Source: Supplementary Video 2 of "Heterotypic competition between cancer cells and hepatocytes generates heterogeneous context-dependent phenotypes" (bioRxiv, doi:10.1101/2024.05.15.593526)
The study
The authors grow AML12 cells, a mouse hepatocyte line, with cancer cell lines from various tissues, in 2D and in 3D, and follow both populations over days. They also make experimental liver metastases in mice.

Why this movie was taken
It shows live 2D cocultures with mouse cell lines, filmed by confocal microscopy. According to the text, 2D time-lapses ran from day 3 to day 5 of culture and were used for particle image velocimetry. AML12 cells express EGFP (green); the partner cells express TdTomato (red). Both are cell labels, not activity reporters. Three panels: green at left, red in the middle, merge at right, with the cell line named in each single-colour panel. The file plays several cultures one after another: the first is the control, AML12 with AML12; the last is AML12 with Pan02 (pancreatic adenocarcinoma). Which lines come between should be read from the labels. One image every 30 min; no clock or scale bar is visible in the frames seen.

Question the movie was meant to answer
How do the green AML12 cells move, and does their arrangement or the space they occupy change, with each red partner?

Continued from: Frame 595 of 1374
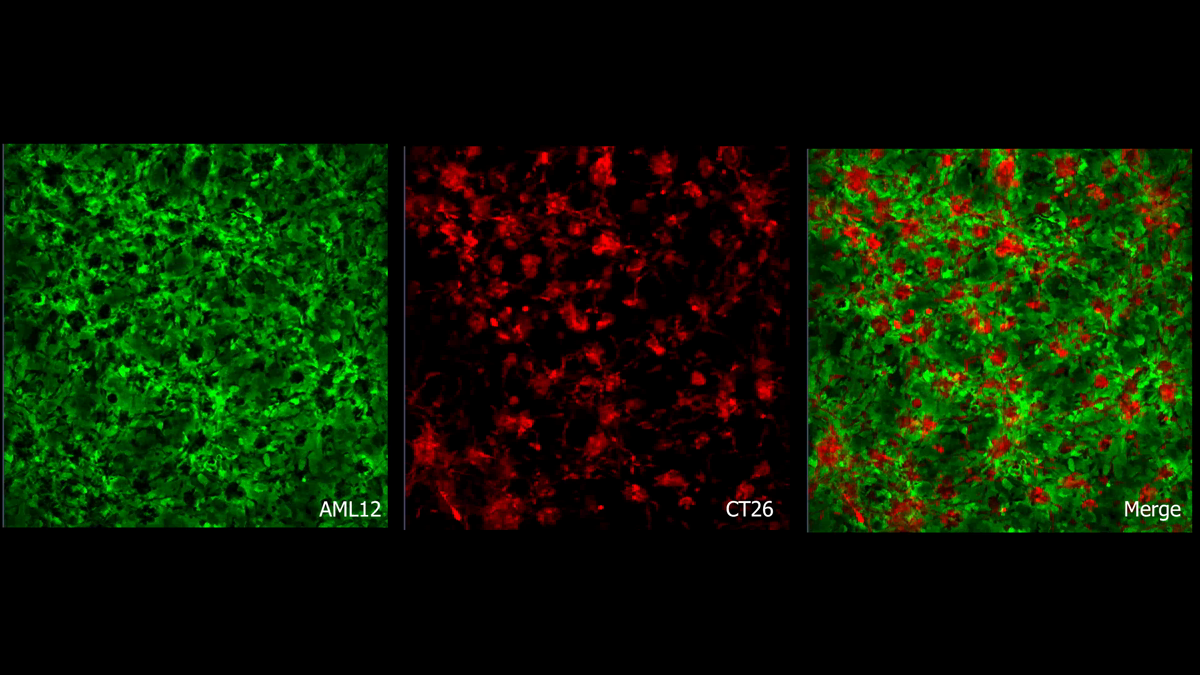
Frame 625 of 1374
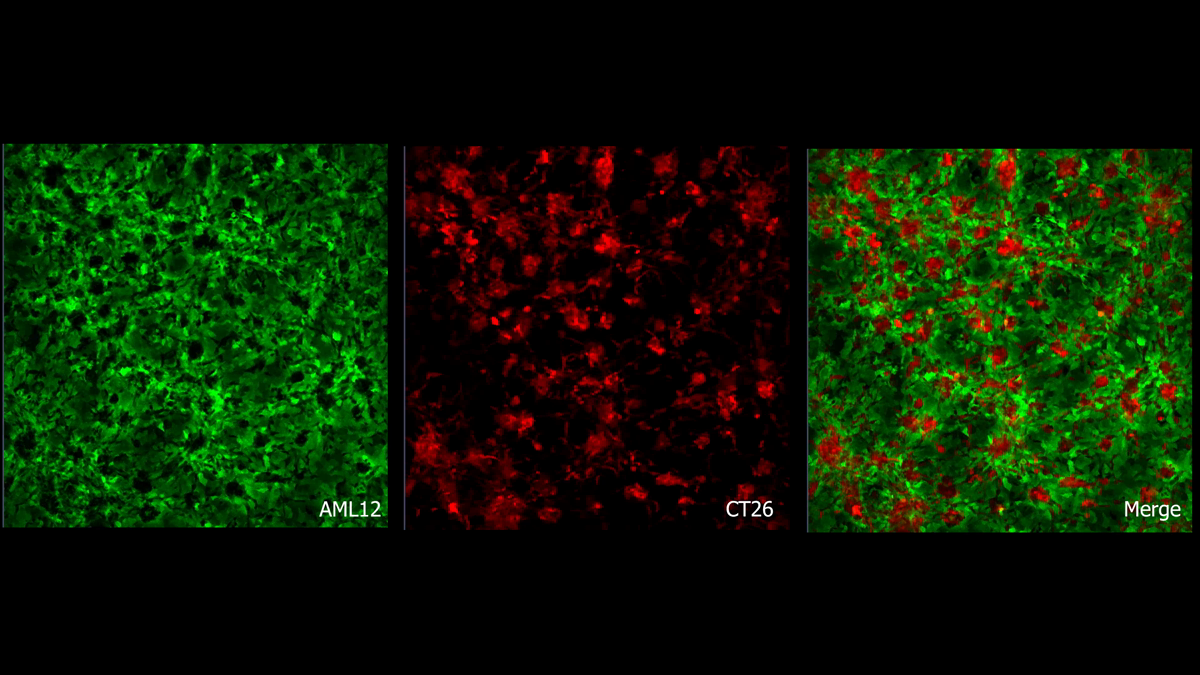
The AML12 sheet holds around the CT26 islands over this short interval, with only local adjustment. Most islands keep their places and neighbours, and the thin CT26 strands linking some of them persist. The gaps in the hepatocyte layer neither merge nor visibly widen, and no cords form as they did with B16. Broad, dim AML12 cells stay spread, so any tension in the sheet is apparently still borne by its attachments to the substrate and between cells.

Movement is confined to small shape changes. In one central cluster, CT26 and AML12 cells shift slightly against each other, changing where their labels overlap. A few small, rounded, double-labelled bodies also persist. They may be cells stacked on one another, or dying cells or engulfed debris, which the labels cannot distinguish. TdTomato fades mildly while the islands remain, so this is probably bleaching rather than CT26 loss. Island growth and hepatocyte retraction both remain possible over a longer interval.

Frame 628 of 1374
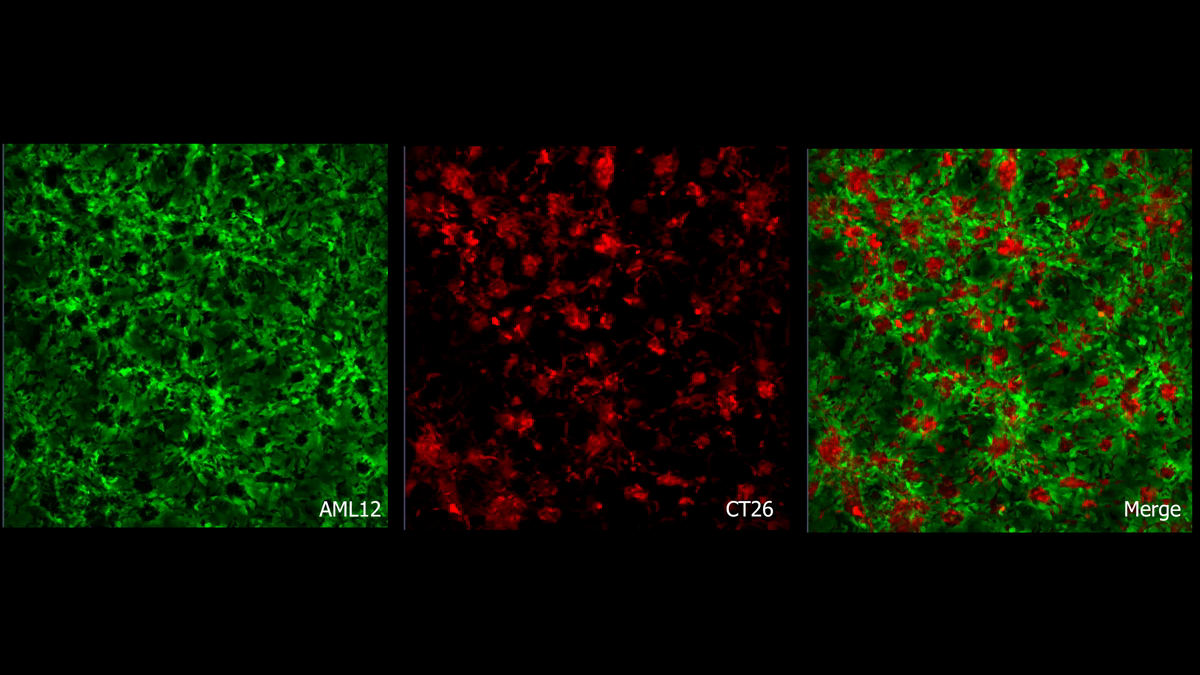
The AML12 sheet still holds around the CT26 islands, and the populations keep essentially the same arrangement. The bright cluster of hepatocytes near the centre, the broad spread cells beside it and the larger rounded gaps all stay in place, while CT26 islands and their linking strands neither merge nor visibly enlarge.

A small rounded gap left of centre, beside an existing CT26 cluster, looks more distinct, but this is poor evidence of hepatocytes drawing back. EGFP drops by about a tenth across the whole field in the same single step, TdTomato by much less, and thin AML12 areas darken together while outlines sharpen. A small shift of the focal plane would do this, showing less of the flattened cells that bridge such gaps. Neighbouring cells do not recoil or stretch. With only one or two images, at most about an hour, neither retraction nor island growth can be judged.

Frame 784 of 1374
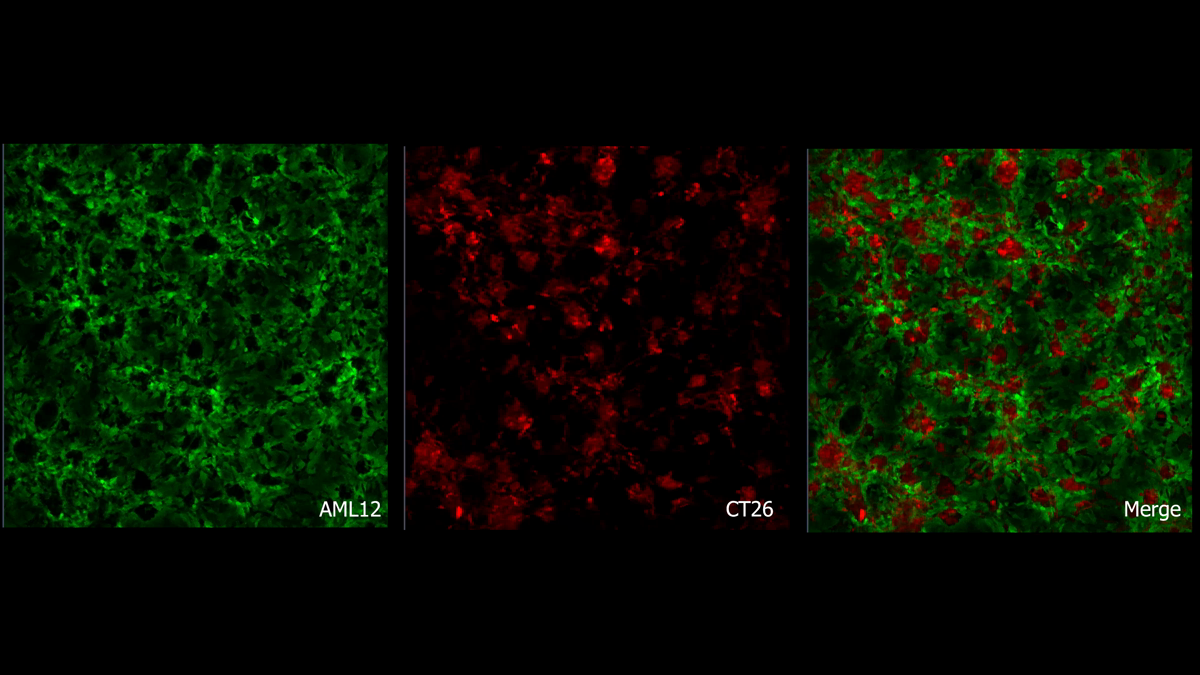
The AML12 sheet stays connected around the CT26 islands but slowly opens at its gaps: many gap rims become rounder and cleaner, and several gaps widen modestly. The clearest, near the lower left edge, enlarges gradually into a smooth oval that is dark in both labels, so CT26 cells do not visibly fill the space the hepatocytes leave. Actomyosin tension along the rim probably draws hepatocyte edges back there, although cells dying or lifting out of the focal plane could also leave a hole.

Most CT26 islands keep their positions and neighbours without merging, which argues against outward growth as the main force. The hepatocytes do not collapse into cords as with B16, suggesting that substrate grip and junctions still largely resist the pull. Broad, thin AML12 cells and CT26 strands fade gradually, probably with some bleaching. One double-labelled rounded body right of centre vanishes late, as a detached or dying cell might.

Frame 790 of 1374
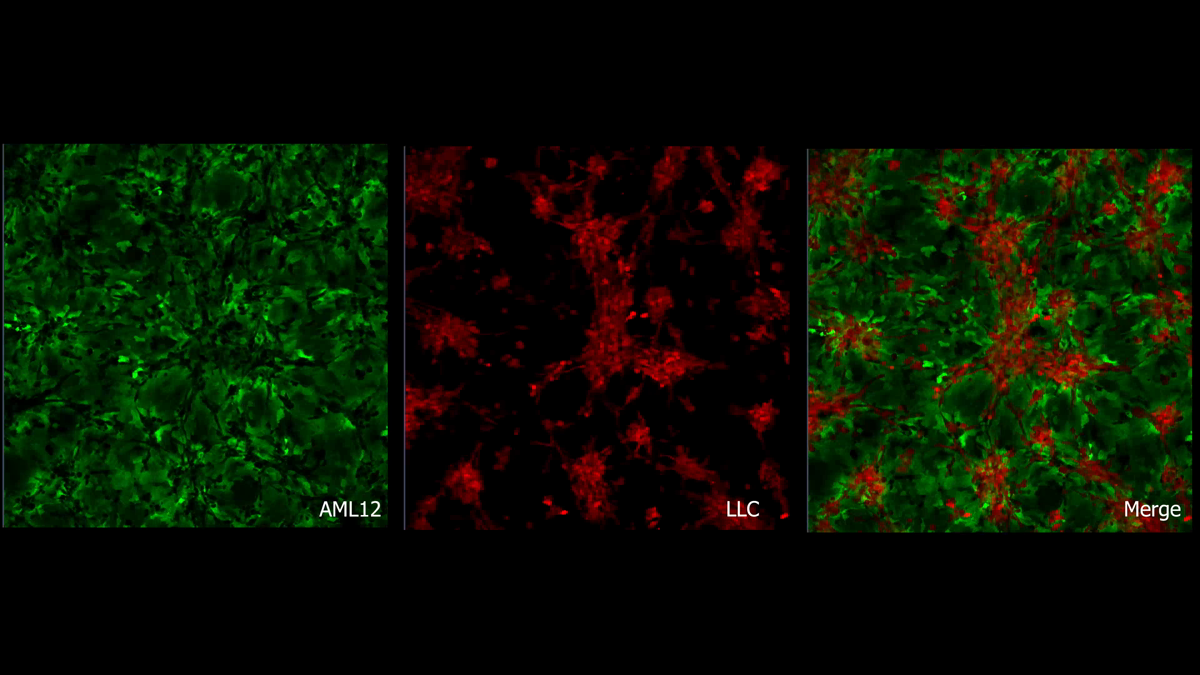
The hepatocytes now share their layer with LLC cells, a mouse Lewis lung carcinoma line, so the loss of rounded gaps reflects a new culture, not the CT26 openings closing. Near the start of this sequence, LLC cells form dense, star-shaped colonies. The largest joins several into a branched central hub, and spindle-shaped cells stream from the edges, some bridging to neighbouring colonies. AML12 cells remain a largely continuous sheet between them, and broken EGFP signal persists within colony areas, so hepatocytes are interleaved with or overlapped by LLC cells rather than cleanly excluded.

Around the hub, narrow AML12 cells and thin dark clefts, many apparently holding LLC strands, point toward the colony. LLC cells may be migrating outward between hepatocytes, or contracting colonies may be pulling neighbours into radial alignment. Outward movement of the tips or inward movement of the AML12 cells would help distinguish these; one frame cannot.

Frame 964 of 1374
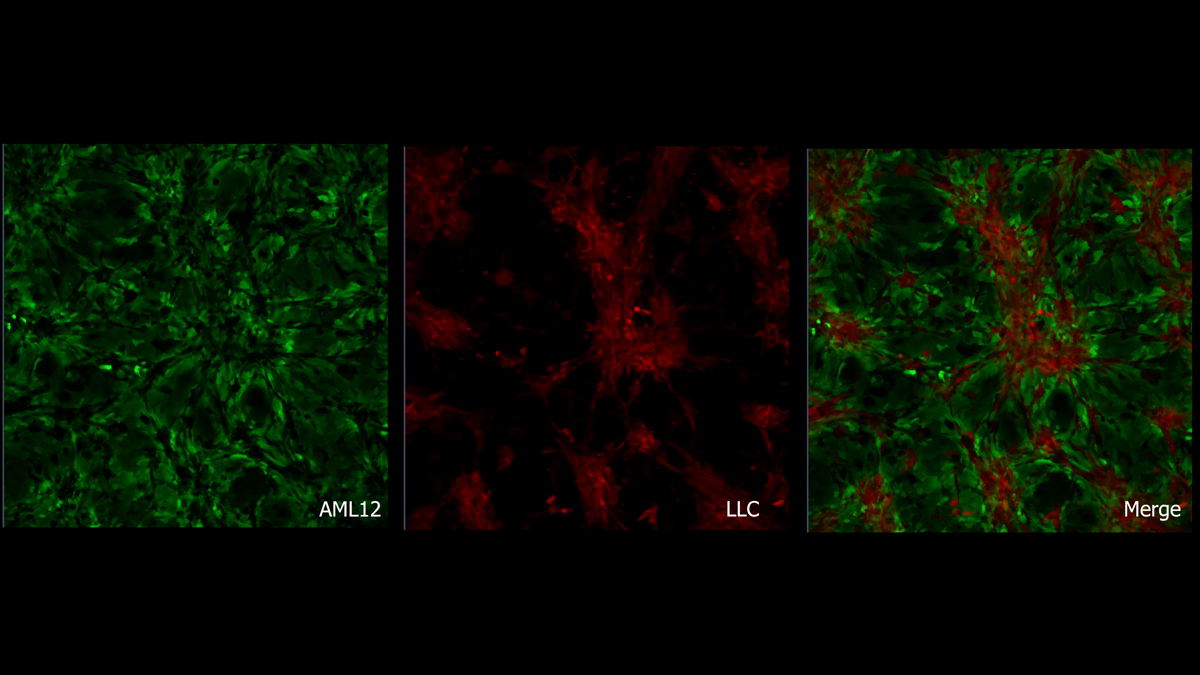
The LLC colonies consolidate and probably pull the surrounding AML12 sheet with them. Hepatocytes and LLC cells move together, locally in the same direction, in streams that converge on the hub and on several neighbouring colonies; AML12 cells travel roughly six times as far as in the control. Motion peaks within the first quarter of the interval and then fades. The central hub's trunk shifts toward a neighbouring round colony, and LLC cells fill most of the gap between that colony and the lower arm, leaving a small hole beside two persistent bright cells.

AML12 cells around the hub and other colonies become narrower and line up more clearly as rays, while others curve around broad, dim areas. Between colonies the layer thins, and several rounded openings dark in both labels appear or widen, including one below the hub. The sheet stays largely connected rather than breaking into cords as with B16. Because hepatocytes are carried toward the colonies instead of LLC tips advancing broadly outward between them, contractile pulling now seems likelier than migration alone, although LLC spindles could also guide alignment and force itself is not seen. Many small LLC clusters and single cells between colonies gradually become indistinct; joining, spreading thin, death and bleaching remain possible.

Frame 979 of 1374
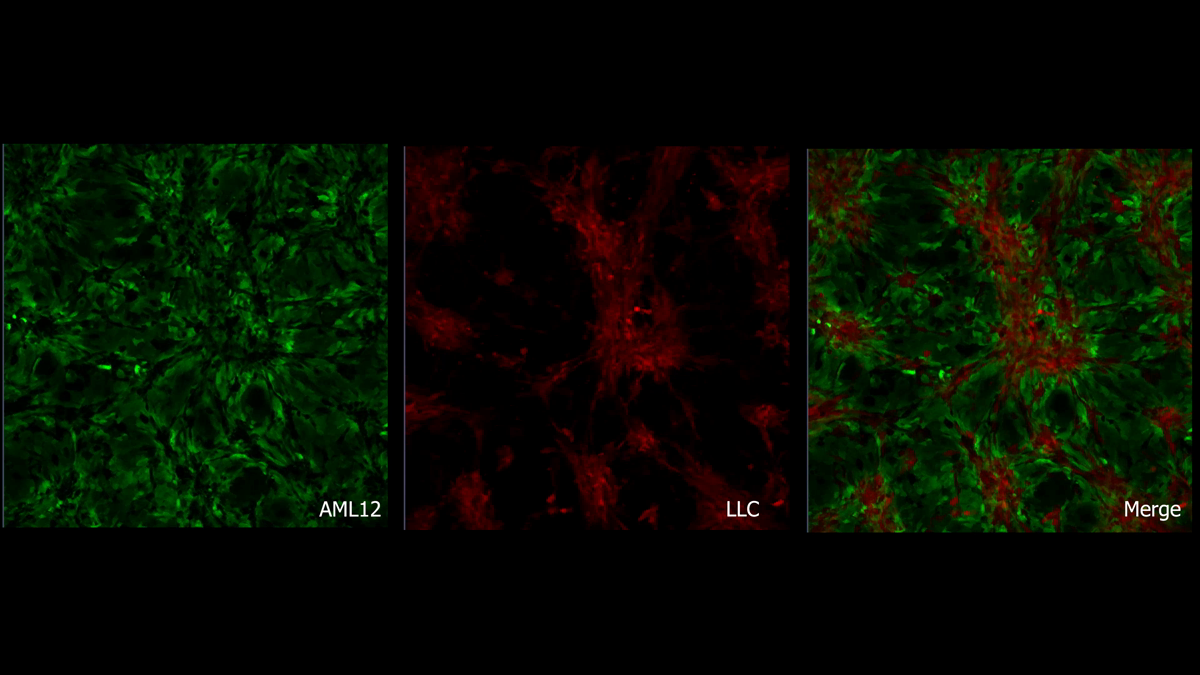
The LLC–AML12 layer holds its arrangement over this short interval. The consolidated hub keeps its trunk and lower arm, and the small hole beside the two bright LLC cells neither closes nor widens. Narrow AML12 cells still converge on the hub, with LLC spindles between them, and hepatocytes below it still curve around the same dark, rounded area. The spindle tips show no clear outward advance and the AML12 rays no clear inward slide, so any pull from the colony is probably balanced by substrate grip and cell–cell adhesion. With two frames per image this is about 4 h, and hepatocytes shift only about a quarter to a third as far as in equal intervals early in this culture, so the inward movement has largely stopped. Alignment left over from earlier movement would look the same.

The one small local change is left of the hub, near the bright, compact AML12 cells: a small, bright LLC body shifts slightly and fades while its neighbours persist. It may be a loosely attached or dying cell, or debris, leaving the focal plane, rather than a sign of wider LLC loss.

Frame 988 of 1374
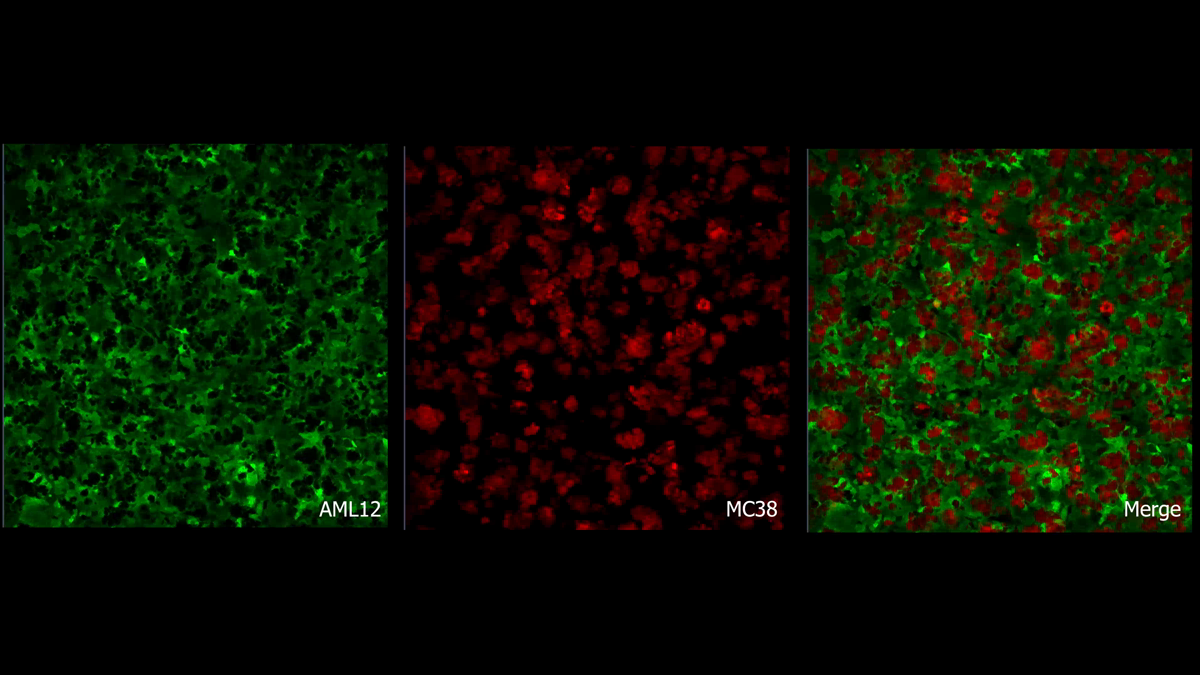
The hepatocytes now share their layer with MC38 cells, a mouse colon adenocarcinoma line, so the loss of LLC hubs and radial AML12 alignment reflects a new culture, not relaxation. Near the start of this sequence, MC38 cells form many small, compact islands spread throughout the layer, some touching to make short, irregular chains. AML12 cells remain a connected sheet around them, with broad, dim cells and brighter, narrow bridges squeezed between islands.

The lobed island edges match scalloped gaps in the hepatocyte sheet, suggesting that rounded MC38 cells hold together and bulge against softer or more spread neighbours. Daughters staying together after division probably built the islands, though aggregation is possible. This resembles CT26 more than LLC, but with more numerous islands and few linking strands; seeding density could contribute. Merging islands would suggest growth or attraction, whereas rounder, emptier gaps would favour hepatocyte retraction; one frame cannot show which.

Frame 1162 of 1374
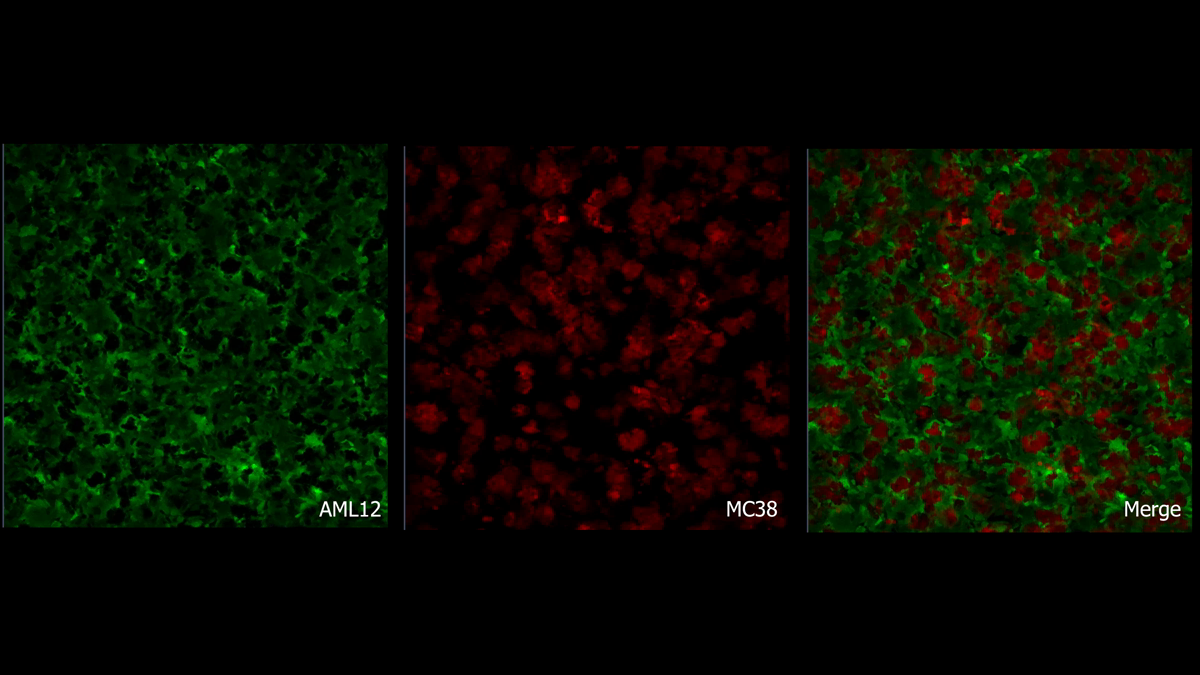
The AML12 sheet and MC38 islands largely hold their ground: most islands keep their places and neighbours, and hepatocytes stay connected instead of collapsing into cords as with B16. Most reshaping comes early, when ragged gap edges smooth and many islands become broader and less sharply outlined, some touching their neighbours. MC38 cells may be spreading or dividing there, although lower contrast or slight defocus could also soften the outlines, so growth is only weakly supported.

One dark gap beside a large central-right island opens slowly and stays dark in both labels. An AML12 edge probably retracts or thins there, and the island does not visibly expand to fill it. The bright hepatocyte cluster near the lower edge persists around its MC38 neighbours. A small double-labelled body near the centre disappears early, perhaps a dying or detached cell. Both labels dim while the islands and sheet remain, so bleaching is likelier than widespread cell loss.

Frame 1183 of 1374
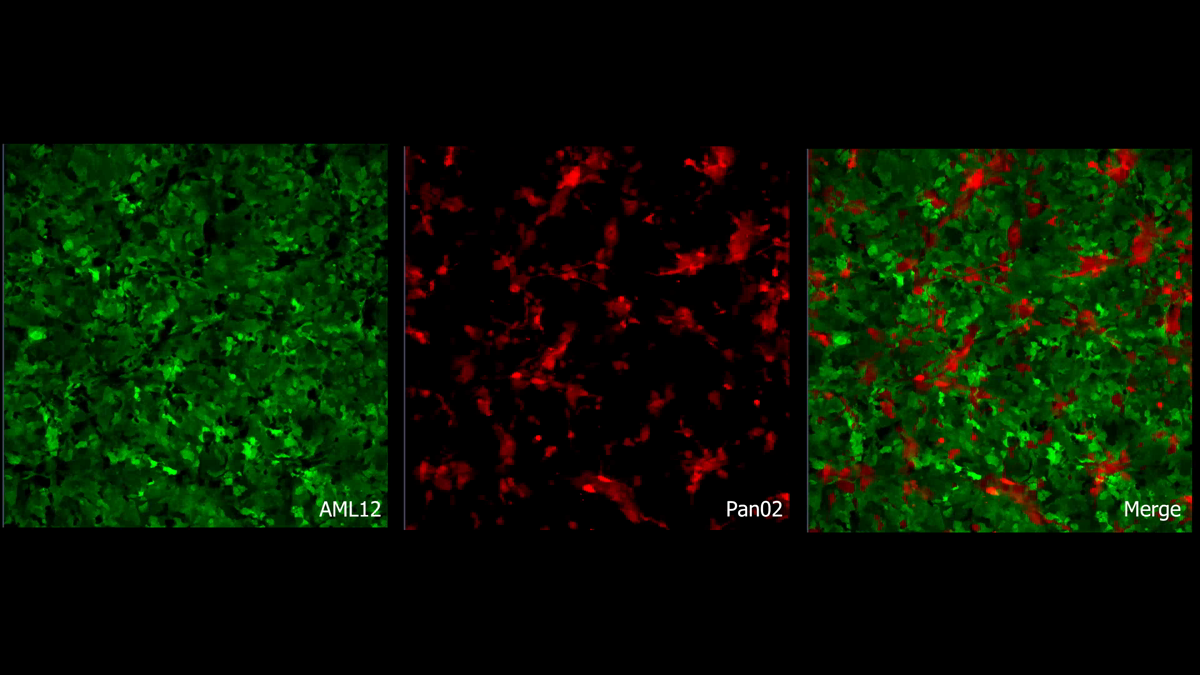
The hepatocytes now share their layer with Pan02 cells, a mouse pancreatic adenocarcinoma line, so the fuller AML12 sheet reflects a new culture, not hepatocytes reclaiming space from MC38 islands, which held their places to the end. Near the start of this sequence, AML12 cells form an almost continuous sheet of broad, dim cells mixed with compact, brighter ones, broken mainly by narrow clefts. Pan02 cells occupy a minority of the area as scattered single cells and elongated, ragged groups, several extending thin, pointed processes between hepatocytes.

These shapes recall LLC spindles more than rounded MC38 islands, and suggest weaker Pan02 cohesion with protrusions gripping the substrate or neighbouring cells. Some groups lie along clefts in the sheet, so Pan02 cells may be wedging hepatocytes apart or following existing gaps. The small Pan02 share could reflect slow growth or low seeding. Tips advancing would favour migration, and AML12 cells drawn toward the groups would favour contraction; one frame cannot show which.

